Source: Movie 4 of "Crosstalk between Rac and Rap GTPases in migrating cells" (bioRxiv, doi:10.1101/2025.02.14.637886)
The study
The authors film the activity of small GTPases in migrating A431 cells (a human keratinocyte-derived cancer line). Rac is known as a regulator of cell protrusion, Rap as a regulator of adhesion. They also use light-controlled perturbations to test whether either one influences the other.

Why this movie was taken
To image both activities at once in the same cell, plated on fibronectin-coated glass at 37 °C, with no light-controlled perturbation. The cell co-expresses a Rac sensor (mCherry-3xp67phox-GBD, shown in green) and a Rap sensor (mCitrine-2xRalGDS-GBD, shown in magenta); overlap looks white. Each sensor moves from the cytosol to the plasma membrane where its GTPase is active. TIRF microscopy sees only the layer next to the glass, so a brighter local signal reports more active GTPase there. Single merged panel; 30 frames per min (one every 2 s), 416 frames, about 14 min; printed clock in h:min. No scale bar is visible in the frames supplied.

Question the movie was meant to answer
Where and when are Rac and Rap active relative to each other and to movements of the cell edge?

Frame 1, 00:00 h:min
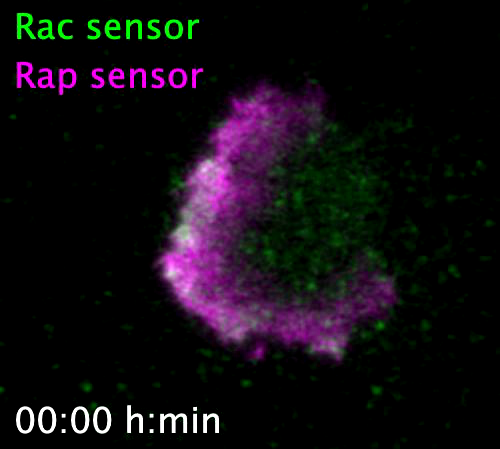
This A431 cell moves by coupling two processes at its edge. In migrating cells generally, Rac-GTP drives branched actin assembly through WAVE and Arp2/3 and pushes the membrane out, while Rap-GTP helps activate integrins, through effectors such as RIAM and talin, so that new membrane grips the fibronectin. Exchange factors load both GTPases with GTP and GAPs switch them off, so their active zones can shift within seconds to minutes. Each sensor binds only the GTP-bound form, and following both in one unperturbed cell tests whether the two activities rise together, in sequence or in different places as the edge moves.

The cell is already polarized. Active Rap fills a broad crescent that wraps around one side and tapers toward its two ends, while the central and opposite regions hold little Rap sensor. Active Rac is more restricted: its sensor concentrates in short patches at the outer margin of the crescent, overlapping Rap, including one at a small corner of the flanking edge. The faint Rac sensor signal under the cell body is probably mostly unbound cytosolic probe. Close membrane contact could brighten both sensors, but their different widths suggest real differences in activity. The crescent is probably the leading side; one frame cannot show whether it is advancing.

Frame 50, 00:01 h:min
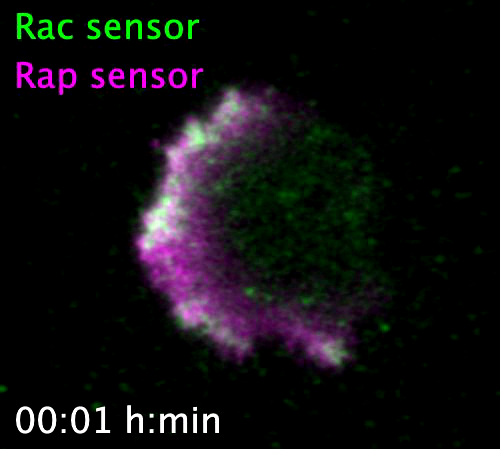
The cell is advancing on the crescent side, which supports the earlier guess that this is the front: the edge moves outward along much of that side, most clearly on the flank that was set back at the start. Meanwhile the Rap sensor fades from the crescent's two trailing tips, so Rap activity becomes more concentrated toward the front.

Active Rac behaves differently, as short-lived patches that appear, fade and reappear along the margin within tens of seconds. One flares beside the foremost corner, then Rac activity strengthens on the adjoining flank, which bulges outward; by now it is high again near the corner. Between these Rac episodes the corner holds a strong Rap patch with little Rac, so the two activities can separate locally. Rac may trigger bursts of actin-driven protrusion while longer-lasting Rap activity supports adhesion behind them. Rap following Rac at one corner is only a hint of sequence, and a ruffle changing its glass contact should affect both sensors rather than shift their ratio.

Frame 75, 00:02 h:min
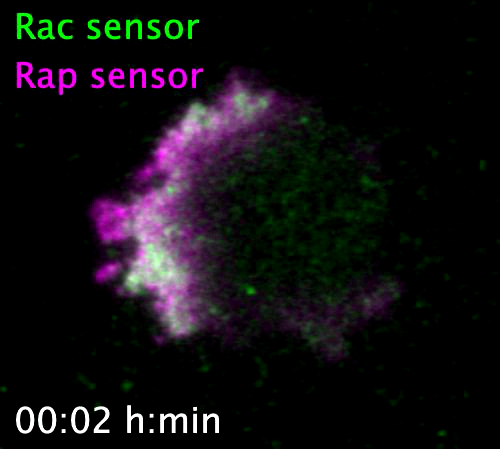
The front launches a fast local protrusion, and Rac and Rap activity separate along it. For most of the interval the foremost corner stays Rap-rich and Rac-poor while Rac patches burn on either side. Rac then flares at the corner itself, and within about 8 s new membrane reaches the glass well beyond it, strong in Rap sensor but nearly without Rac sensor, while active Rac stays at the base.

Dark gaps behind the new contacts suggest that the membrane arches off the glass and touches down ahead. Such speed fits a bleb or a ruffle folding down. Rap may be preparing integrins there, though adhesion is not shown. The Rac-poor contacts persist for seconds, so a brief delay between channels is unlikely to explain them.

Because Rap was already high before this Rac flare, the earlier hint that Rap follows Rac is not a fixed order. On the trailing flank, both sensors fade, including at its small corner, probably as activity or glass contact is lost there.

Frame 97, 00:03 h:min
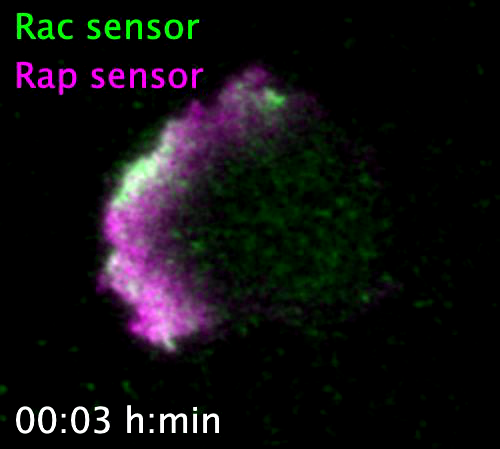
The cell consolidates its fast protrusion into a continuous front. The farthest Rap-rich tips pull back within about 8 s, but the gaps behind them fill in and most of the gained ground is kept, as expected if arched membrane settles onto the glass. Active Rac then rises inside the retained lobe, so here Rap activity came first.

On the neighbouring flank, Rac and Rap sensors become intense together. Rac then drops within about 8 s while Rap stays high, and the edge pushes outward as Rac falls. A new Rac zone soon builds on the opposite side of the foremost point, in a thin rim where the set-back edge advances, with Rap broader behind it. Rac GAPs or local inhibition could end each burst, but neither is tested here. Rap's slower loss would suit a role in holding newly placed membrane.

The trailing small corner loses nearly all sensor signal, leaving both activities concentrated toward the front.

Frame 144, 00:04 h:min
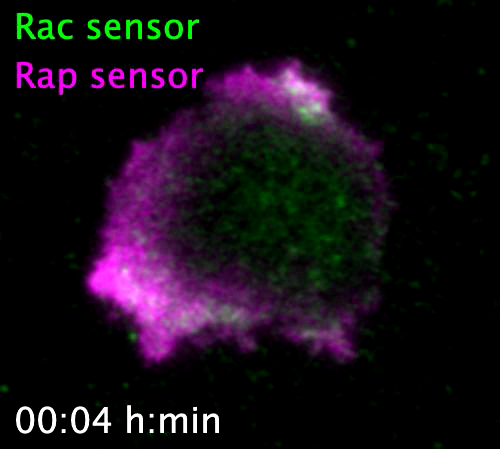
The cell loosens its single-front polarity: active Rac and Rap spread from the ends of the old crescent onto the quiet trailing side, which begins to protrude. On the old front, the earlier Rac zone fades while Rac fires at the far tip of the neighbouring flank. From there Rac spreads back along the edge within about 12 s and gathers at a corner, consistent with a travelling zone or neighbouring patches firing in turn. The corner protrudes while Rac is high. Within about 12 s Rac has dropped and Rap, already present, rises further, so here the Rac peak comes first, unlike in the retained lobe earlier.

The far tip shows another touch-down. Roughly 10 s after Rac leaves it, a hollow Rap-positive, Rac-poor ring lands just beyond the edge, as expected if the rim of a bleb or ruffle meets the glass first. Its centre fills within about 10-15 s, leaving a Rap-rich lobe with little Rac, and the notch beside it later fills with strong Rap. Both sensors then appear along the formerly dim flank, starting with a comparatively Rac-rich mix and ending with Rap-rich tips. At the crescent's other end, a Rac burst accompanies another outgrowth, while Rap fades along the intervening front.

Probably the cell is spreading or preparing to turn. Renewed glass contact may reveal part of this rim, but would not alone explain its changing Rac-to-Rap balance.

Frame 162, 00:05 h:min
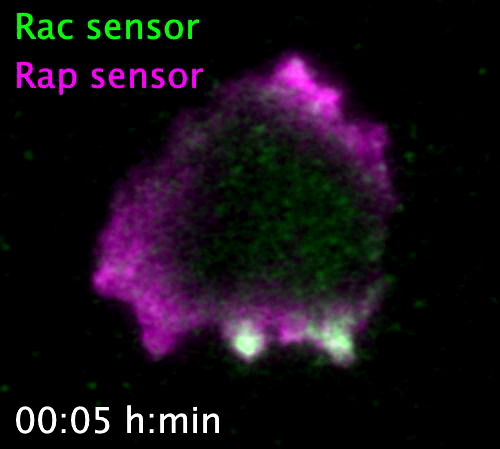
The cell weakens its original front and shifts activity to its two ends. The old Rap-rich corner has little active Rac and now loses Rap as well, gradually over about 36 s, so its Rap activity outlasts Rac but is not permanent. The intervening front, where Rap had already faded, pulls back, consistent with lost support for protrusion or adhesion.

At the opposite end, Rac peaks first. It then falls within about 20 s while Rap strengthens at the tip, and a neighbouring Rap-rich stretch pushes outward. On the formerly dim flank, two existing outgrowths ignite with Rac. One becomes a compact, stationary spot that starts Rac-rich and later gains Rap sensor, yet it widens more than it advances. High Rac therefore need not produce immediate extension; actin may be building a small ruffle there. Closer membrane contact could add brightness, but not by itself the Rac-first shift. The competing ends make a turn or split of polarity more likely than uniform spreading.

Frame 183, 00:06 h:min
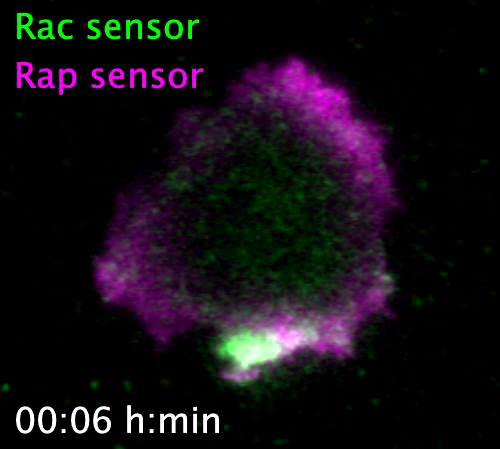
The cell now concentrates Rac activity on its former trailing side, building a strong new protrusive zone while its old front weakens. The compact Rac spot persists and widens. Beside it, a second Rac zone ignites between the two outgrowths, and within about 15 s they join into a continuous band, consistent with neighbouring patches recruiting each other through positive feedback. Within another 12 s, Rac falls at the band's far end but Rap stays high, repeating the Rac-first decay seen elsewhere.

At the end of the interval, a thin Rap-rich, Rac-poor strip appears beyond the strongest Rac patch, separated by a dim gap. This resembles the earlier fast protrusion: probably a ruffle or bleb touching down ahead of its base. Sustained Rac activity thus precedes new glass contact here.

The old corner keeps losing Rap and the adjoining front retracts further. At the opposite end, Rap stays high with little Rac as the notch fills and the edge smooths, so polarity is shifting but not yet resolved into one front.

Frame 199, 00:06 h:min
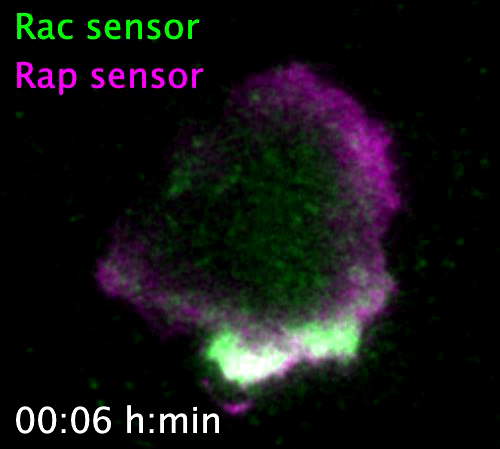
The cell builds its new front on the former trailing side by repeating a cycle: Rac activity rises, membrane touches down ahead, and the gap fills. Within about 5 s, the earlier Rap-rich strip is absorbed into the sensor-rich zone, supporting a touch-down that is retained rather than lost. Rac dips briefly while Rap stays mixed in, then surges again over about 15 s, and the edge moves outward. In the last few seconds, a thin, Rac-poor, Rap-positive arc appears farther out, probably the contact rim of another ruffle or bleb.

The neighbouring outgrowth, where Rac had fallen and Rap remained, regains strong Rac within about 10 s. High Rap therefore does not prevent Rac from firing again. The two Rac zones persist side by side, with a narrow Rap-richer junction between them.

Meanwhile the old front loses Rap and pulls in, leaving a narrow tip at its corner. At the opposite end, Rap does not simply fade: it drops at the old outgrowth but rises along the adjoining flank, nearer the new front. Rap activity is therefore shifting around the margin as polarity tips.

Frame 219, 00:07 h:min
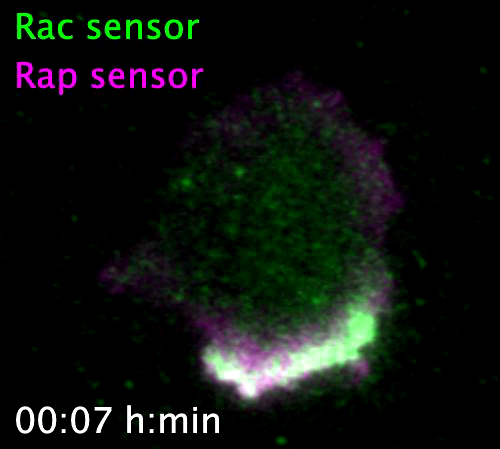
The cell now resolves its competition between fronts: Rac activity joins into one band on the former trailing side while Rap drains from most of the remaining margin. The outlying Rap-positive arc disappears within about 4 s, but a second one lands near the same place about 15 s later. It too fades within seconds; a narrow Rap-positive point then grows from the band toward that site and gains Rac. An overhanging ruffle or bleb may thus touch the glass repeatedly before contact holds.

Meanwhile Rac fills the Rap-richer junction, linking the two zones. Rac then collapses beside the flank, leaving a small spot and a Rap-rich gap with a short outward tip. By the end, Rac has re-fired through the gap and shifted along the flank, while the tip stays Rac-poor.

The front also layers itself: Rac narrows to the rim as Rap strengthens behind it, and much of the band advances by about 5% of the cell's width. This fits Rac driving protrusion and Rap supporting adhesion in newly placed membrane.

At the opposite end, Rap falls to half or less while it rises behind the new front, so uniform bleaching cannot explain the loss; competition for a limited activator or sensor pool could. The margin there pulls in slightly as it dims, so this movie does not show which comes first.

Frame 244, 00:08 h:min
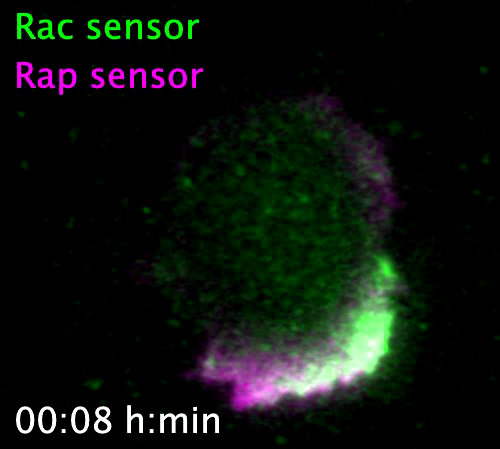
The cell commits to the new front: Rac activity fires along nearly its whole margin, then migrates toward one flank as the old front lets go. Over the first 16 s, Rac fills the remaining gap and the Rac-poor tip there disappears into the band. Rac then collapses at the far end within about 20 s, leaving strong Rap that persists to the end, while Rac widens at the flank corner, pushes the edge outward, and lights a small new spot farther along.

The front now grades from Rac-rich at the newly activated flank, through mixed, to Rap-rich where Rac has decayed. This is consistent with a travelling Rac zone, perhaps excitable activation with delayed inhibition, trailed by longer-lived Rap.

The old corner's tip holds weak Rap at first, then withdraws mostly within about 10 s, and the adjoining margin also pulls in. Weakened adhesion is a plausible cause, though loss of close glass contact would also remove signal.

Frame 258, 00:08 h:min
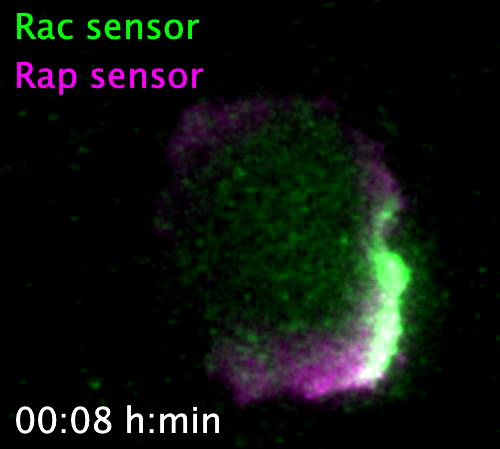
The cell carries its Rac zone around the new front onto the flank, with Rap trailing behind. Over about 28 s, active Rac disappears from the older stretch, leaving Rap-rich membrane. Rap then dims at the far end while its peak shifts toward the retreating Rac. Thus Rap also moves along the margin, with a longer tail, supporting the earlier travelling-zone idea.

Ahead, the small flank spot grows into a Rac-rich, Rap-poor lobe that bulges outward and joins the main zone. Another Rac spot lights farther along, where weak Rap had remained, then links to it. This stepwise firing fits neighbouring patches igniting in turn, probably through local positive feedback with delayed inhibition behind.

On the side opposite the new front, Rap returns within about 10 s with little Rac, and the visible margin extends slightly. The old side is therefore not permanently silenced, and polarity is less settled than "commits" implied; renewed glass contact could contribute.

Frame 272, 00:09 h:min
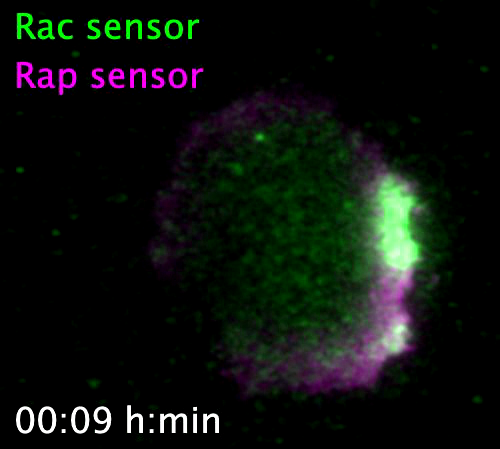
The cell moves its Rac zone farther along the flank, and Rap activity takes over the stretch it leaves. Within about 10 s, Rac fills the gap to the next flank spot while switching off at the older corner. The zone then contracts for several seconds into one compact lobe before lengthening again along the flank. Loss at the rear and ignition ahead again favour a travelling excitable zone. Just ahead of the lobe, a small Rap-positive, Rac-poor contact lands for about 8 s and is lost, probably another ruffle or bleb touching the glass briefly.

The flank lobe, Rac-rich and Rap-poor at first, gains Rap sensor as it ages, so Rac leads here. The membrane still carrying Rac advances. Directly behind it, membrane that was strongly Rac-active becomes Rap-rich and Rac-poor and only holds its position, while the oldest corner pulls in although Rap remains. Rap may help hold new ground, but it does not push the edge forward alone and does not always prevent withdrawal. A small Rac patch re-fires in this wake at the bulging corner, so any inhibition behind the zone is brief or local.

On the opposite side, the renewed Rap spreads into a thin, dim rim without strong Rac and the corner rounds off. The Rap revival noted earlier therefore does not build a competing front.

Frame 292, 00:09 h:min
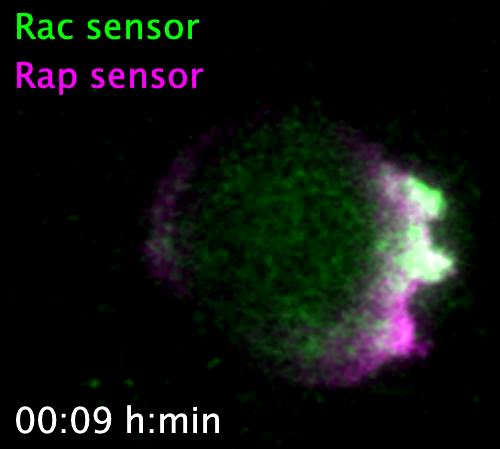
The cell turns its travelling Rac zone into outward protrusion, as the flank band stops moving along the margin and splits. Rap sensor builds in and behind the band. Rac then drops in its middle within about 6 s, leaving two Rac-rich lobes joined by Rap-rich membrane, all farther out than before. Locally ending Rac bursts, rather than a simple wave, could sculpt such lobes.

Ahead of one lobe, a separate Rap-positive, Rac-poor contact appears at nearly the site where a brief one was lost moments ago. This time it persists for about 30 s while the lobe grows toward it. Within the last several seconds, Rac-rich membrane fills the gap and the contact itself. Rap thus precedes Rac at this contact, probably a ruffle or bleb rim that touches down repeatedly before it is retained.

At the wake corner, Rac and Rap intensify together, then Rac falls while Rap stays high and a Rap-rich tip extends. Meanwhile the older stretch beyond it loses Rap and pulls in, and the Rap rim across the cell shrinks, concentrating activity at the new front.

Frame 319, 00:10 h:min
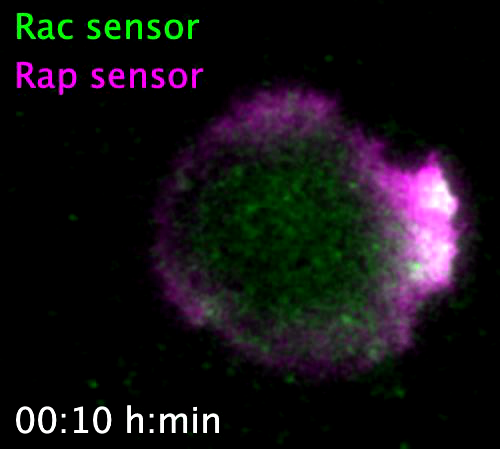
The cell converts its two Rac-driven lobes into one blunt, Rap-rich protrusion. Within about 10 s, Rac leaves the lobe nearer the wake, which stays strongly Rap-positive, and intensifies in the other lobe, filling the notch between them. Rac then shrinks toward that lobe's tip. About 25 s later it re-fires at the base of the Rap-rich lobe and spreads into it, so high Rap again does not block Rac. By the end, Rap has risen sharply across the whole protrusion and Rac is dropping. This fits Rac bursts building the protrusion and Rap activity accumulating as it matures.

The old wake corner gradually loses Rap and pulls in slightly. Around the rest of the cell, however, a dim Rap rim spreads along nearly the entire margin, and one side advances as a broad Rap-rich bulge with only weak Rac. The shrinking rim noted earlier was therefore temporary. Probably the cell is also spreading or settling onto the glass there; renewed contact could reveal part of the rim, but Rac remains comparatively scarce.

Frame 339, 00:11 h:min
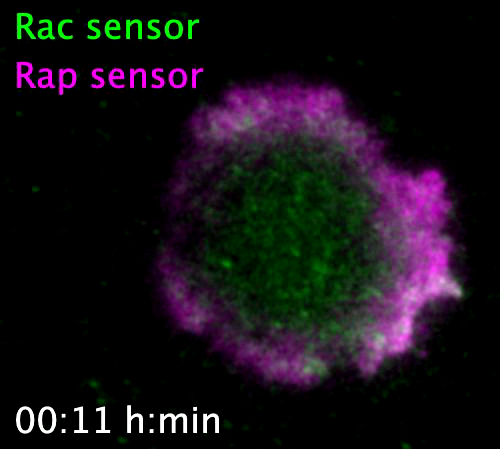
The cell shuts down Rac in its blunt protrusion and restarts it on the adjoining margin, repeating the Rac-then-Rap sequence there. Within about 8 s, Rac concentrates in one lobe, then shrinks to its corner and is mostly gone after about 20 s, while Rap stays intense throughout. Rap then fades too, and most of the protrusion's edge pulls back slightly, leaving a small Rac-positive point at the corner. Rap's slower loss again fits a temporary role in holding new membrane.

Next to this corner, a Rac-rich, Rap-poor zone ignites and contracts over about 15 s into a compact patch farther along. Within another 8 s Rac collapses there and Rap replaces it. Rac could activate Rap, but in the study's companion film, where light switches on Rac, the cell spreads without a clear rise in Rap sensor density. A shared upstream input with slower Rap activation and shut-off explains the sequence as well.

Elsewhere, the Rap-rich bulge brightens and widens with moderate Rac mixed in behind its rim, and Rap rises along other parts of the margin. The cell is redistributing activity from one dominant front toward several, so polarity is loosening again.

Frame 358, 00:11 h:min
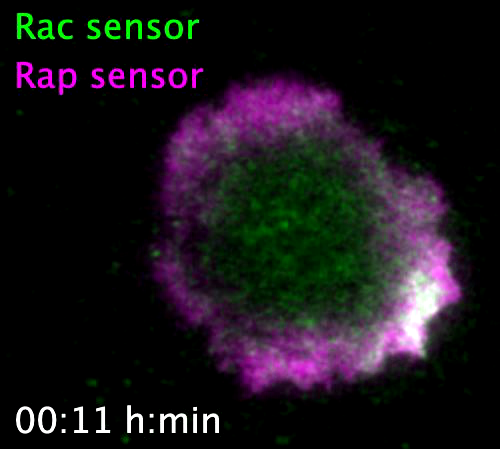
The cell re-fires Rac on the membrane where Rap had just taken over, then fills the concave edge there. Rac first brightens at the small corner point, fades within about 6 s as it rises at the neighbouring tip, and then returns near the corner. Next, a compact, very Rac-rich patch ignites between the two, at the inner side of the Rap-rich band. Over about 12 s, Rac spreads from there toward the second tip, and the notch becomes shallower. Strong Rap persists throughout, so here it precedes Rac and may mark membrane primed for another burst. Because the patch starts behind the edge, Rac probably builds actin there before the margin advances, perhaps as a small ruffle.

Beside it, a gap in the Rap rim closes within about 12 s, and the adjoining margin extends with Rap and only moderate Rac. Across the cell, the Rap-rich bulge spreads along the neighbouring side with little Rac. Meanwhile the blunt protrusion keeps losing Rap, despite a brief Rac patch at its base. Rac is therefore refocusing at one site while Rap becomes nearly circumferential.

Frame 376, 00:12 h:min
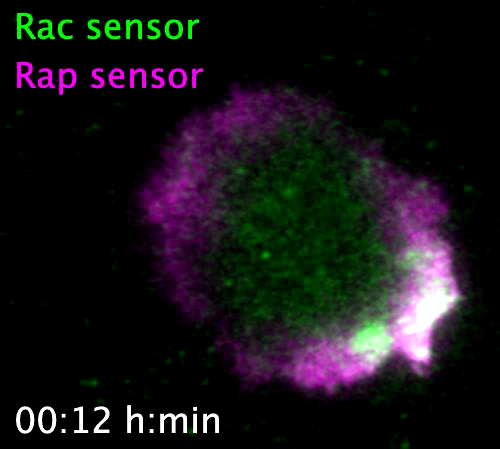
The cell keeps re-igniting Rac at its most active site, moving it between neighbouring stretches of Rap-rich membrane. Rac first drops within about 6 s while Rap stays high. It then flares at one tip and spreads over roughly 12 s to the adjacent corner, which becomes Rac-rich. By the end Rap has risen at that corner, another Rac-then-Rap sequence, while the first tip has lost some Rac and reaches slightly farther out.

On the other side of this tip, a weak Rac spot appears behind the margin and fades, then a compact, Rac-rich, Rap-poor patch ignites within about 6 s near the notch. This resembles neighbouring patches crossing an activation threshold, possibly as small ruffles; the edge there has not clearly advanced.

Across the cell, a Rap-rich point pushes outward with little Rac, but Rap dims along much of the surrounding rim. The nearly circumferential Rap was therefore temporary, and both activities are concentrating again around the Rac-active site.

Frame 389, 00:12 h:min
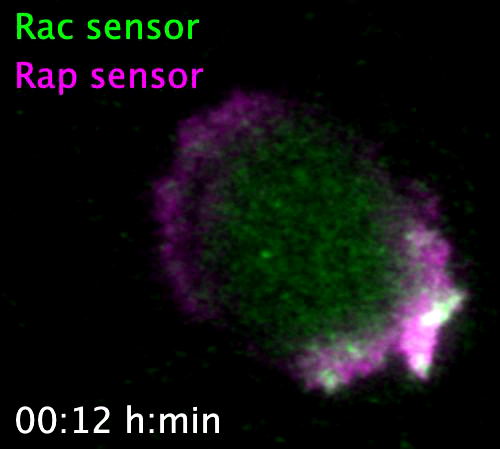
The cell ends its newest Rac burst without building a protrusion and narrows Rac activity to one corner. The compact patch beside the notch spreads briefly along the inner band, then is largely gone within about 8 s. Rap sensor mixes in where it was, but the notch barely changes. Rac ignition alone is therefore not enough for lasting extension, perhaps because this burst was too short or built only a small ruffle.

Across the notch, Rac first fills both the corner and the neighbouring tip. Over the last 14 s or so it withdraws to the corner, which becomes a narrow, slightly longer point, leaving the tip Rap-rich: another Rac-then-Rap sequence. A faint Rac spot appears at the far end of the other band as its Rap dims.

Across the cell, the Rap-rich point retracts and the rim thins, with a dim zone opening behind it. Weakening adhesion or membrane lifting off the glass could explain this, and polarity sharpens again.

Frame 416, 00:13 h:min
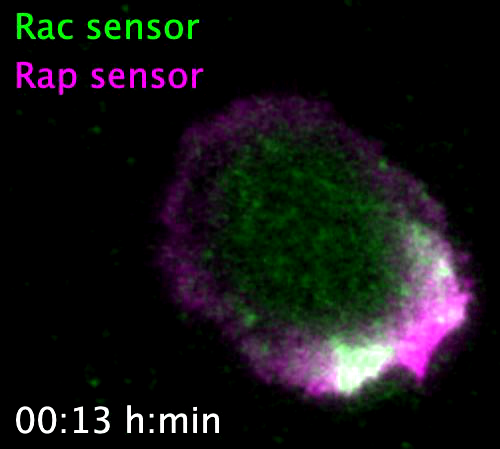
The cell fires one of its strongest Rac bursts, and this one broadens the front. Rac first dims slightly at the narrow corner, then within about 10 s flares there and spreads onto the adjoining flank together with strong Rap. It stays high for about 30 s while the point becomes a broad lobe. Rac then collapses within about 10 s, leaving intense Rap across the lobe. By the end about half of the gained area has been given back, so high Rap does not fully hold it in this short time. Burst duration may matter, since the earlier brief burst built nothing, but this corner was already Rac-active and Rap-rich before it flared.

Across the notch, Rac builds before that collapse and condenses into a compact Rac-rich patch as the margin edges outward. Successive firing of neighbouring excitable patches, or competition for a shared activator, could explain the handover.

Elsewhere, dim Rap becomes nearly circumferential again, so the sharpening of polarity noted earlier was brief. Overall, Rac marks short, shifting bursts near advancing edges, while Rap is broader and usually outlasts them. Their starting order varies, and the sequence alone cannot show whether either one activates the other.

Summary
This A431 cell moves by switching Rac and Rap on and off in shifting zones of its edge. From other work, Rac-GTP drives branched actin assembly and Rap-GTP promotes integrin adhesion; neither actin nor adhesions were imaged here. At 00:00 the cell was polarized, with Rap active across a broad crescent and Rac in short patches at its margin. That side advanced mainly until about 00:03. From 00:04 to 00:06, Rac ignited on the formerly quiet side, first as compact spots and then as a joined band, while the old front lost Rap and retracted. By 00:08 most activity lay in this new front, where the Rac zone travelled along the margin and left Rap-rich membrane behind. Between 00:10 and 00:11, Rap became nearly circumferential and polarity loosened. Activity then refocused, and at 00:13 a strong Rac burst widened a narrow point into a Rap-rich lobe, partly retained, as Rac fired across the neighbouring notch. The cell thus reoriented its front without any imposed perturbation.

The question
The movie answers this partly. Where is fairly clear: both activities concentrate at the periphery, especially at active edges, with Rac in compact patches and Rap in broader zones. They overlap but also separate, as in the Rac-rich spots and Rap-rich corner at 00:05, the graded front at 00:08 and the adjacent Rac-rich patch and Rap-rich lobe at 00:13. When is less clear: Rac often peaks first and falls within about 6–20 s while Rap persists, but Rap sometimes precedes Rac (00:02–00:03, 00:09, 00:11). Across the visible margin, edge speed correlates best with Rac about 12 s later and with Rap about 34 s later. Both correlations are weak (about 0.2), the edge was traced from the sensors themselves, and this is one cell. Earlier A431 measurements also found Rac tightly coupled to protrusion, with minimal delay (PMC10724141). Some edges extend with Rap and little Rac, and some bursts produce no lasting extension. Timing alone cannot show cause. In the companion example films, recruiting active Rap is followed by a brief Rac rise, whereas light-activating Rac gives no clear Rap rise. That argues against reading Rac-then-Rap here as Rac activating Rap.

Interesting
First, Rac patches ignite beside one another, merge and travel along the edge (00:06–00:09), suggesting an excitable system with local positive feedback and delayed inhibition. Confidence is moderate; edge kymographs in many cells and brief local Rac activation, testing for spread and a refractory period, would test this.

Second, Rap-rich, Rac-poor contacts appear ahead of the main edge, separated from it by dim gaps or hollow at first (00:02, 00:03, 00:06, 00:09). Some vanish within about 4–8 s and then return near the same site before the edge fills in, so ruffles or blebs may touch down several times with Rap already active. Confidence is moderate for touch-down but low for a Rap function; a membrane marker, side-view imaging and a talin or paxillin marker, with and without Rap inhibition, would help.

Third, a brief Rac burst failed to extend the edge (00:12), whereas one lasting about 30 s widened a lobe (00:13), and the persistent spot that joined a band at 00:05–00:06 widened first and then advanced with the new front. Burst duration may set a threshold for protrusion. Confidence is low, because these sites differed in prior Rac and Rap activity and the final lobe gave back about half its gain; light pulses of varied length could test it.

